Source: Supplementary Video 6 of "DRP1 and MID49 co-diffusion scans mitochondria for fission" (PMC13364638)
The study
The authors use live super-resolution microscopy in cultured human cells to follow DRP1, a dynamin-related GTPase needed for mitochondrial fission, on the mitochondrial surface, and test how its adaptor proteins affect it.

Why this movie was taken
Earlier work linked actin and the endoplasmic reticulum to constriction of mitochondria, so the authors imaged actin together with DRP1 and mitochondria. A living U2OS cell, with no drug treatment or knockout stated, carries mEGFP fused to DRP1 at the endogenous gene (CRISPR knock-in). Single-panel, three-colour overlay, 2D structured illumination microscopy (SIM): mitochondria magenta (MitoTracker Orange), DRP1 green (mEGFP), actin cyan (SiR-actin). Overlapping colours can look whitish. The field is a small, magnified region of a cell. About 155 frames; frame interval and total duration are not stated and no clock is printed; the paper says time resolution was lower than in its two-colour movies (112 ms per frame). Scale bar 0.5 µm.

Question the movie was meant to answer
Where is the actin signal relative to DRP1 and the mitochondria, and does this change over time?

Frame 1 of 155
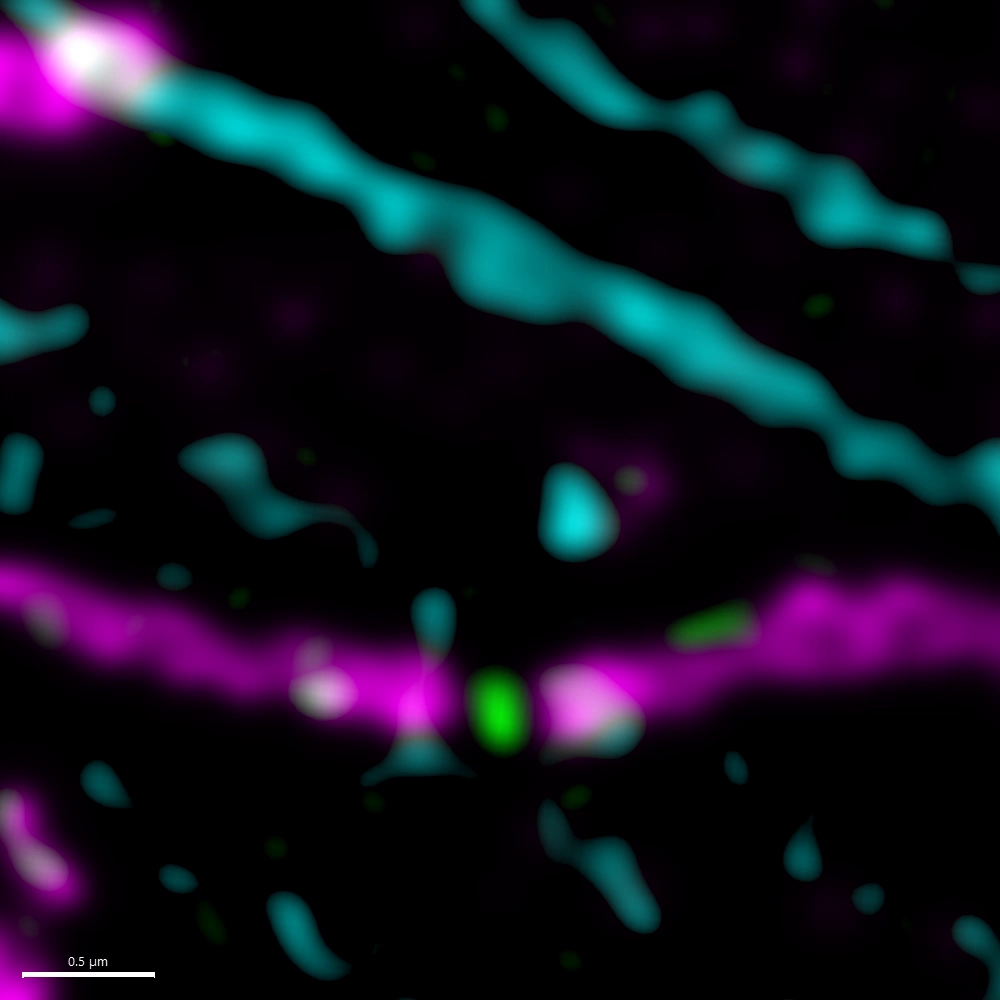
DRP1 cycles between cytosol and mitochondrion: adaptors in the outer membrane recruit it, it assembles around the tubule, and GTP hydrolysis lets the assembly tighten and drive fission. DRP1 rings are generally thought to be too narrow to enclose an unconstricted mitochondrion, so ER contacts and actin polymerised nearby are proposed to narrow it first. Here endogenous DRP1, MitoTracker and SiR-actin, which reports filamentous actin, are followed together to ask whether actin sits at the DRP1 site, beside it or elsewhere, and when.

The long mitochondrion is already at a late constriction or has just divided: its MitoTracker signal is interrupted for roughly 0.3 µm, and the brightest DRP1 assembly fills that gap. A neck too thin or too dye-poor to detect could still join the halves, so this frame alone cannot establish fission. Filamentous actin lies close to both ends, crossing the mitochondrion just to one side of the gap and overlapping the opposite tip, but the DRP1 assembly itself shows little actin. That flanking arrangement could reflect force on the membrane or chance overlap in projection. Fainter DRP1 clusters elsewhere on the tubule sit where it remains continuous, so DRP1 binding alone does not mark division. The thick actin cables nearby are probably stress fibres.

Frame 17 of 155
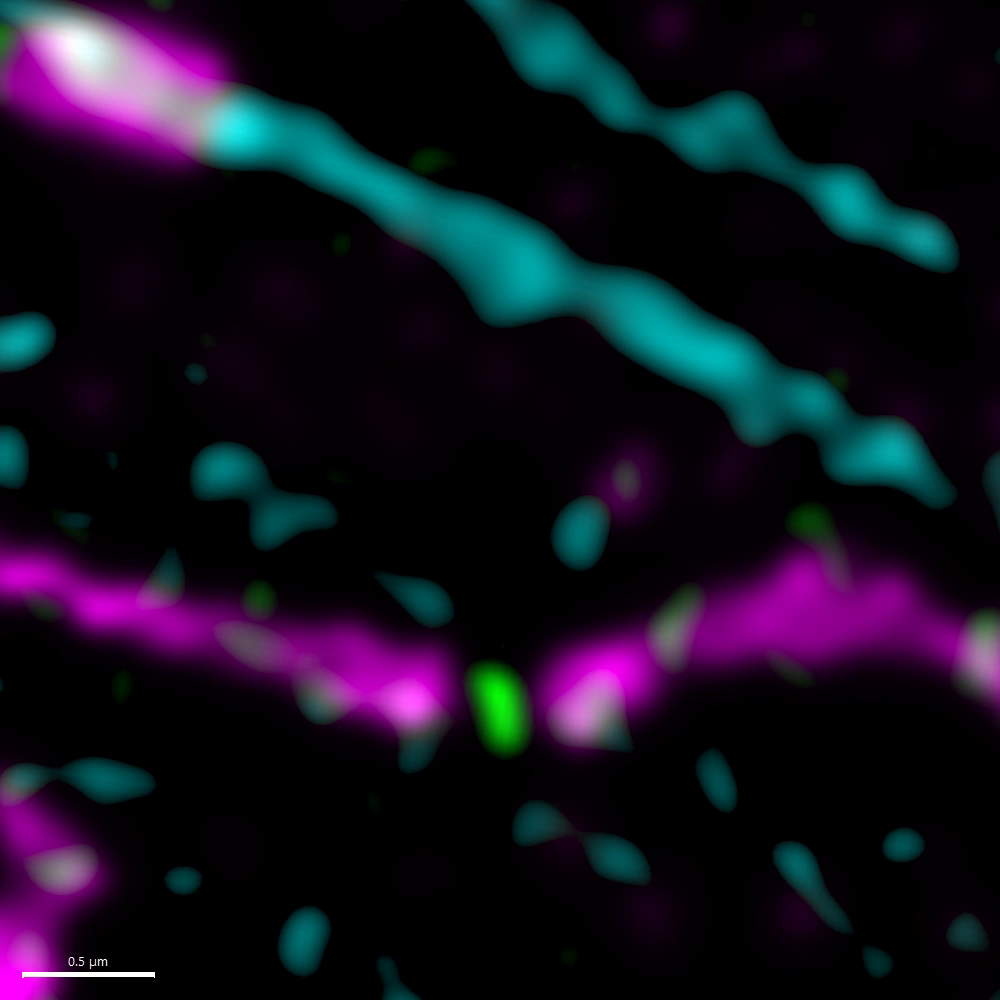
The fission-site DRP1 assembly is stable over this interval: it stays bright in the gap and ends up slightly longer across the mitochondrion's axis, consistent with a collar seen from the side. The two MitoTracker-positive ends remain about 0.3 µm apart and do not recoil, so a thin neck may still join them, or DRP1 or the ER may tether two separated tips.

Actin around the site is more changeable. The filament crossing the left-hand tip thins, leaving one patch drifting off above and another beneath the tip, while actin persists at the opposite tip. DRP1 still shows little actin overlap, so holding this assembly does not seem to need a steady actin crossing.

To the right of the gap, a DRP1 cluster that lay lengthwise along the tubule's edge comes to lie across it, probably by partial wrapping or subunit exchange. The tubule remains continuous there. Another cluster, at the right edge of the field, appears and persists.

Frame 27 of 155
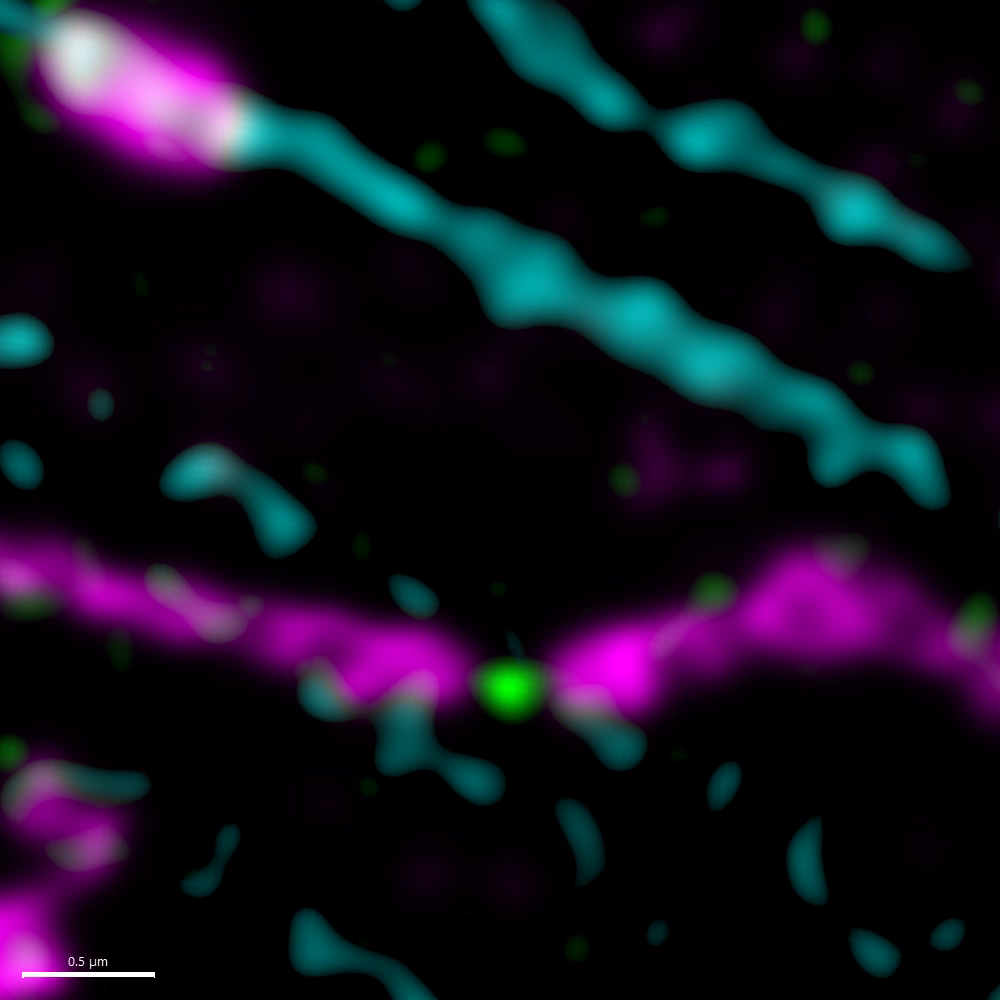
The DRP1 assembly in the gap compacts: it shortens by about 0.1 µm across the mitochondrial axis, mostly by losing its lower end, and the elongated collar becomes a tapered, then nearly round focus. Its total signal falls by roughly a third to frame 25 before starting to recover, so subunit loss from one end explains the compaction better than tightening of an unchanged collar, although tilting out of focus would look similar. The MitoTracker-positive tips draw slightly closer and do not retract, which fits a persisting neck or tether but still cannot date scission.

Actin is now closer to DRP1. A small actin patch appears against its upper edge early in the interval, persists while it shortens, then fades to a trace. Under the left-hand tip, filamentous actin extends a branch below the gap, probably by polymerisation or filament movement. Both stay beside DRP1 rather than coating it, and a causal link is unproven.

The DRP1 cluster to the right returns to the tubule's edge, so its crosswise position was transient.

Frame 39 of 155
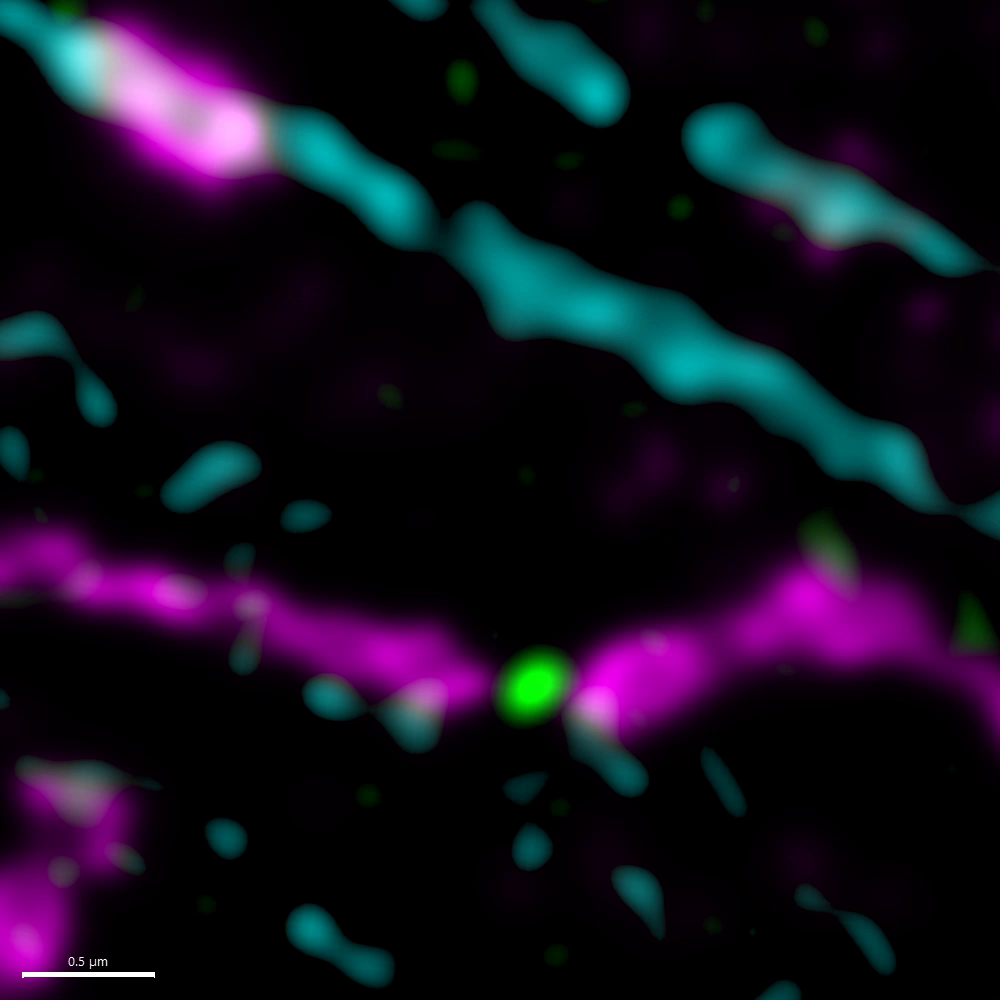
The DRP1 assembly now grows by net recruitment: its signal rises by more than half while it changes from round to an oblique, larger oval, so its earlier compaction did not continue. DRP1 elsewhere in the field does not rise with it, which argues against a focus or exposure change; subunits probably join from the cytosol or from DRP1 already on the membrane. The assembly and both mitochondrial tips shift up to 0.1 µm to the right together, with the MitoTracker gap still near 0.3 µm. Such shared movement favours a physical link, such as a thin neck or a DRP1 or ER tether, though cytoplasmic drift could also carry them. The left tip tapers toward DRP1.

Actin turns over faster than DRP1. The patch above DRP1 briefly regrows, then shrinks to almost nothing. The branch below the gap pinches off and largely disappears, probably by depolymerisation or leaving focus. Actin persists under both tips, closest to DRP1 at the right tip, still flanking rather than coating it.

The edge-bound DRP1 cluster to the right fades while the tubule there stays continuous, suggesting disassembly or departure without fission.

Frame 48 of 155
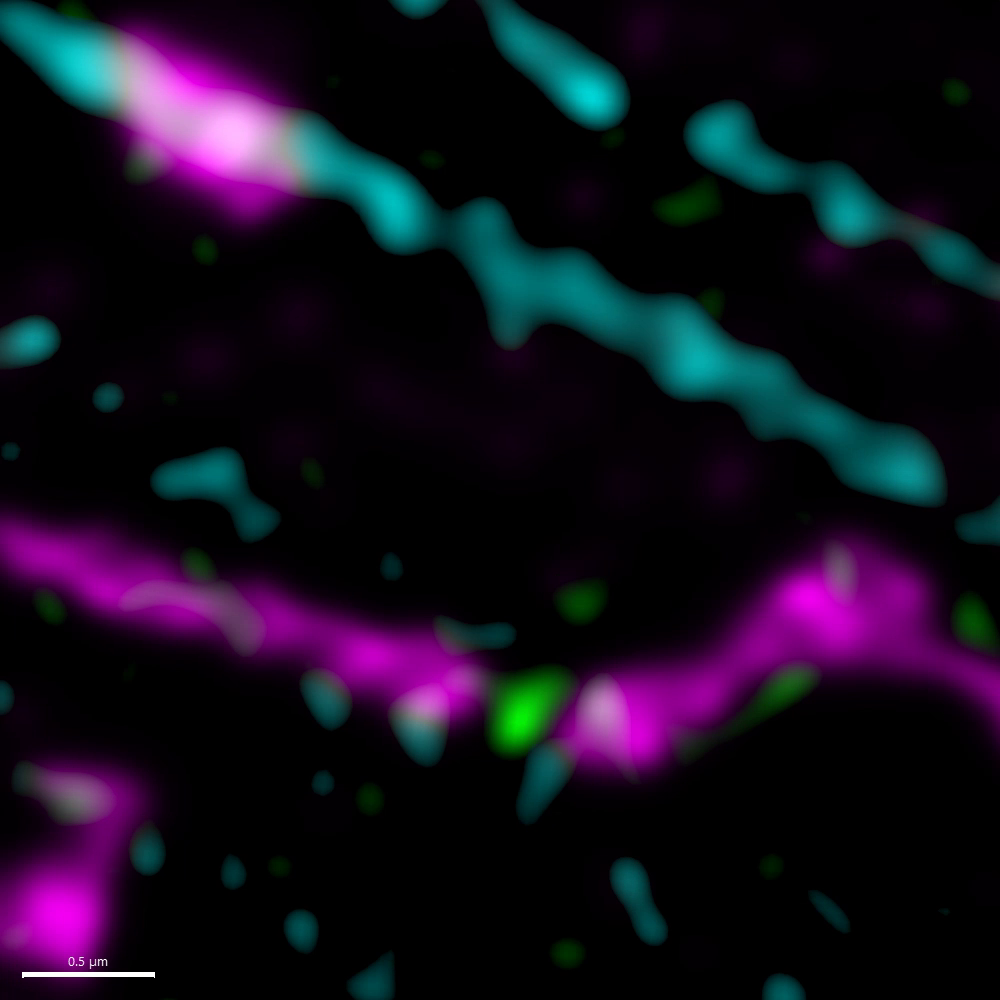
The DRP1 assembly in the gap lengthens again, from about 0.3 to 0.4 µm, and leans obliquely across the mitochondrial axis, with most of the change by frame 45. It stays bright, so the site is probably remodelling by tilting or subunit exchange rather than tightening steadily. The gap remains near 0.3 µm while DRP1 and the right tip shift downward, the tip further, so a link between the tips remains plausible but scission is still unproven.

Actin reorganises more strongly. Filaments beneath the right tip move across it and fork; the fork then breaks down, leaving actin over the tip and one strand reaching DRP1's lower edge. Another short piece appears above the left tip. Actin thus borders the site more closely without coating DRP1, fitting force at the flanks or chance contact.

A new DRP1 cluster grows beneath the right-hand tubule and stretches along its edge, while the older one above keeps fading. The tubule remains continuous, suggesting recruitment without fission.

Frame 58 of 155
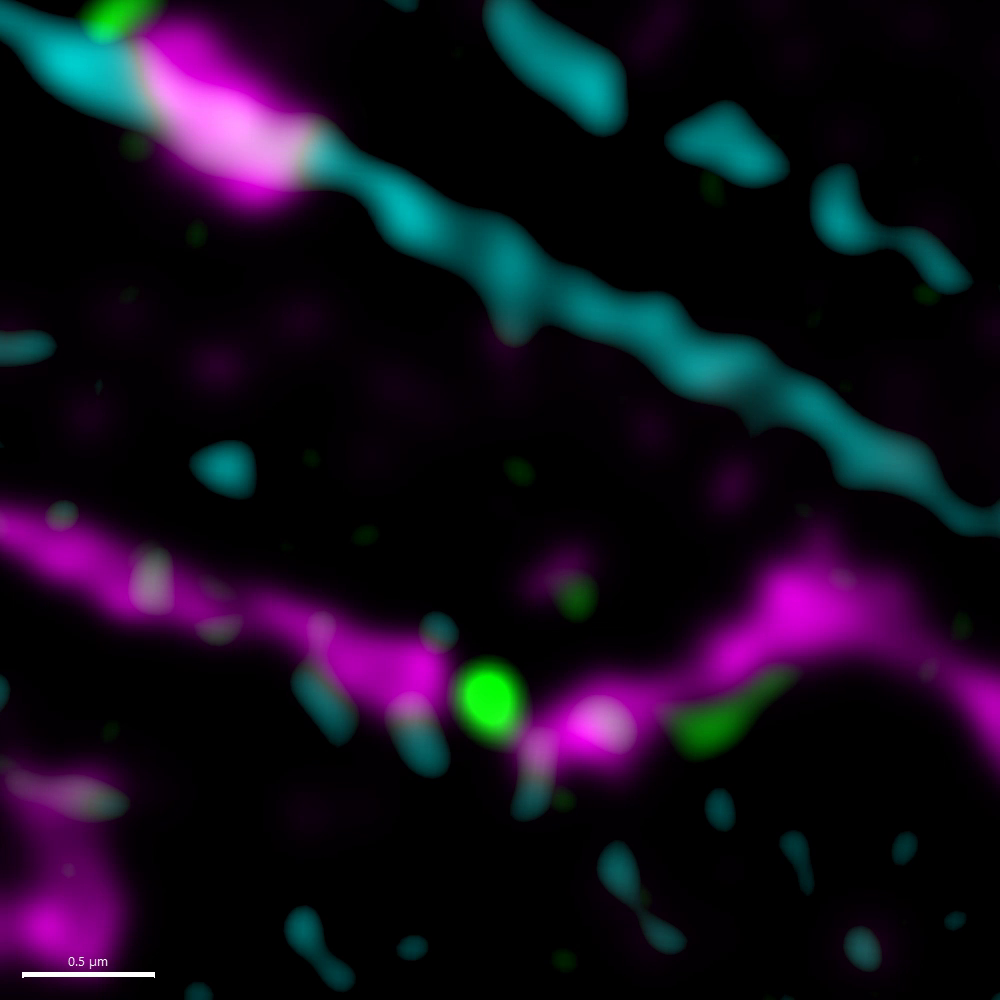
The DRP1 assembly in the gap reorganises and then thickens. It spreads briefly toward the left tip, flips its tilt by frame 53, and becomes a bright, nearly round focus by shortening slightly while widening from about 0.17 to 0.22 µm. Its signal rises by about a fifth or more in the same steps, so the rounding comes with more DRP1, not only with tightening. A ring or short helix changing its angle could account for the tilt, as could subunits exchanging from one side to the other. DRP1 and both tips shift roughly 0.1–0.15 µm to the left, with the gap still near 0.3 µm, again favouring a link between them; scission remains undated.

Actin stays at the flanks: the piece above the left tip shrinks to a small patch, while the strand below DRP1 now crosses the edge of the right tip. DRP1 therefore builds up without an actin coat.

The DRP1 cluster beneath the right-hand tubule thickens and concentrates toward the right tip, where the adjacent tubule narrows and dims but stays continuous. This may be a second constriction starting, or the tubule leaving focus. DRP1 also accumulates at one end of the compact mitochondrion on the actin cable, while the cluster at the far right fades.

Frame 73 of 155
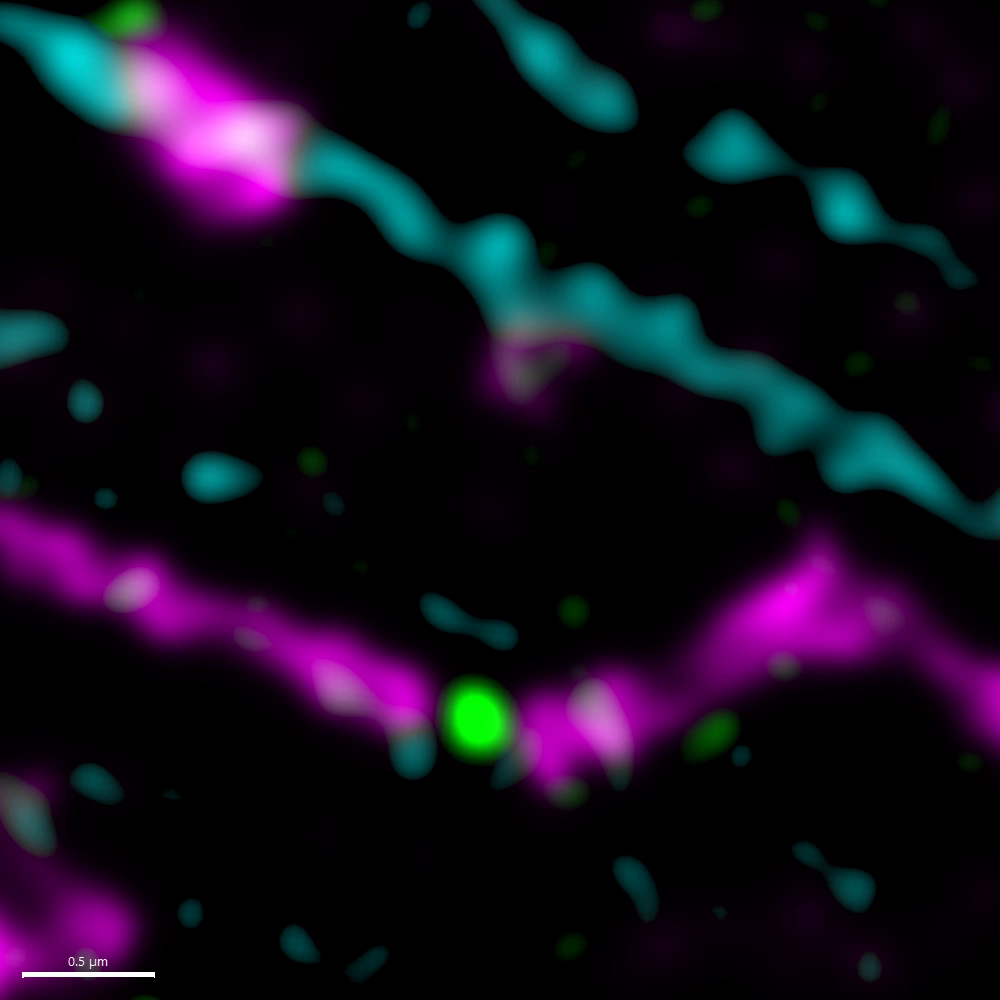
The DRP1 assembly in the gap now holds its rounded form: it stays bright and about 0.3 µm across, with no return to the elongated collar. DRP1 and the left tip settle slightly downward together, and the left half becomes slimmer just behind its tip. The gap remains near 0.3 µm, so the site looks stalled or still tethered, and scission is still undated.

Actin rearranges around this steady focus. The patch above the left tip leaves the mitochondrion and, from frame 68, lengthens into a short strand arching over the gap about 0.1 µm from DRP1, probably by polymerisation or filament sliding. Actin on the right tip stretches across the tubule, while the strand below DRP1 shrinks.

The DRP1 crescent beneath the right-hand tubule shortens, dims and separates from its edge, yet the tubule there keeps thinning: its MitoTracker signal falls by roughly a third, though it stays continuous. A second constriction remains possible, with DRP1 leaving as it develops; stretching or tilting of the tubule out of focus could look the same. A small MitoTracker- and DRP1-positive body appears beside the actin cable, possibly a vesicle or a fragment entering focus.

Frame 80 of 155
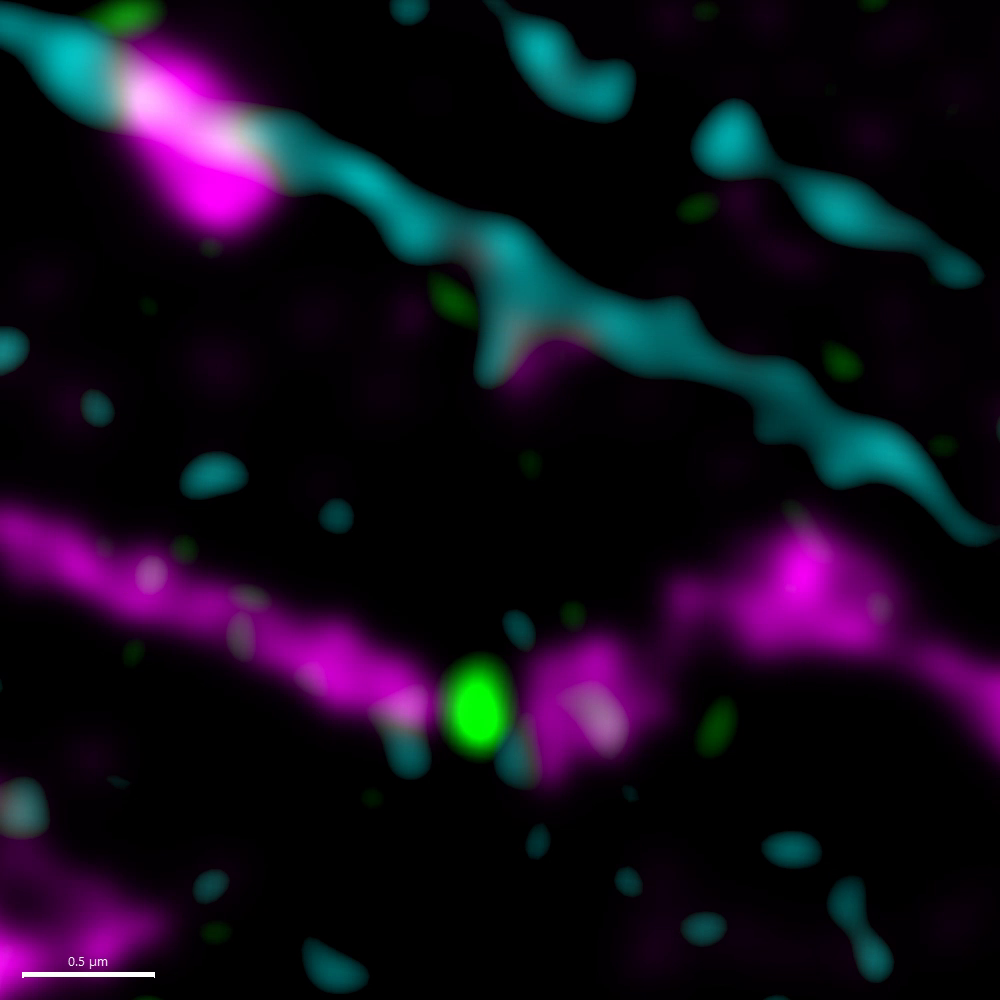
The short mitochondrial segment right of the DRP1 focus is now nearly isolated at both ends. Its bridge to the rest of the tubule loses more than half of its remaining MitoTracker signal by frame 79, and a small MitoTracker-positive bud extends from the far side by frame 78, leaving only a faint, kinked link. The thinning seen earlier thus continues, but stretching, matrix redistribution or movement out of focus could also dim the bridge, and scission is not shown. No DRP1 sits on the bridge now: the crescent that lined this stretch as it began to thin stays detached, so DRP1 may have contributed at the start but is not visibly driving this last step. No actin crosses the bridge.

At the main gap, the bright DRP1 assembly lengthens across the mitochondrial axis by about 0.05 µm, so its rounded form was not final. The actin strand above shortens to a spot, probably by depolymerisation or leaving focus, while actin thickens where the right tip meets DRP1's lower edge. Actin still flanks the assembly.

Near the cable, an actin spur extends over the shrinking MitoTracker-positive body.

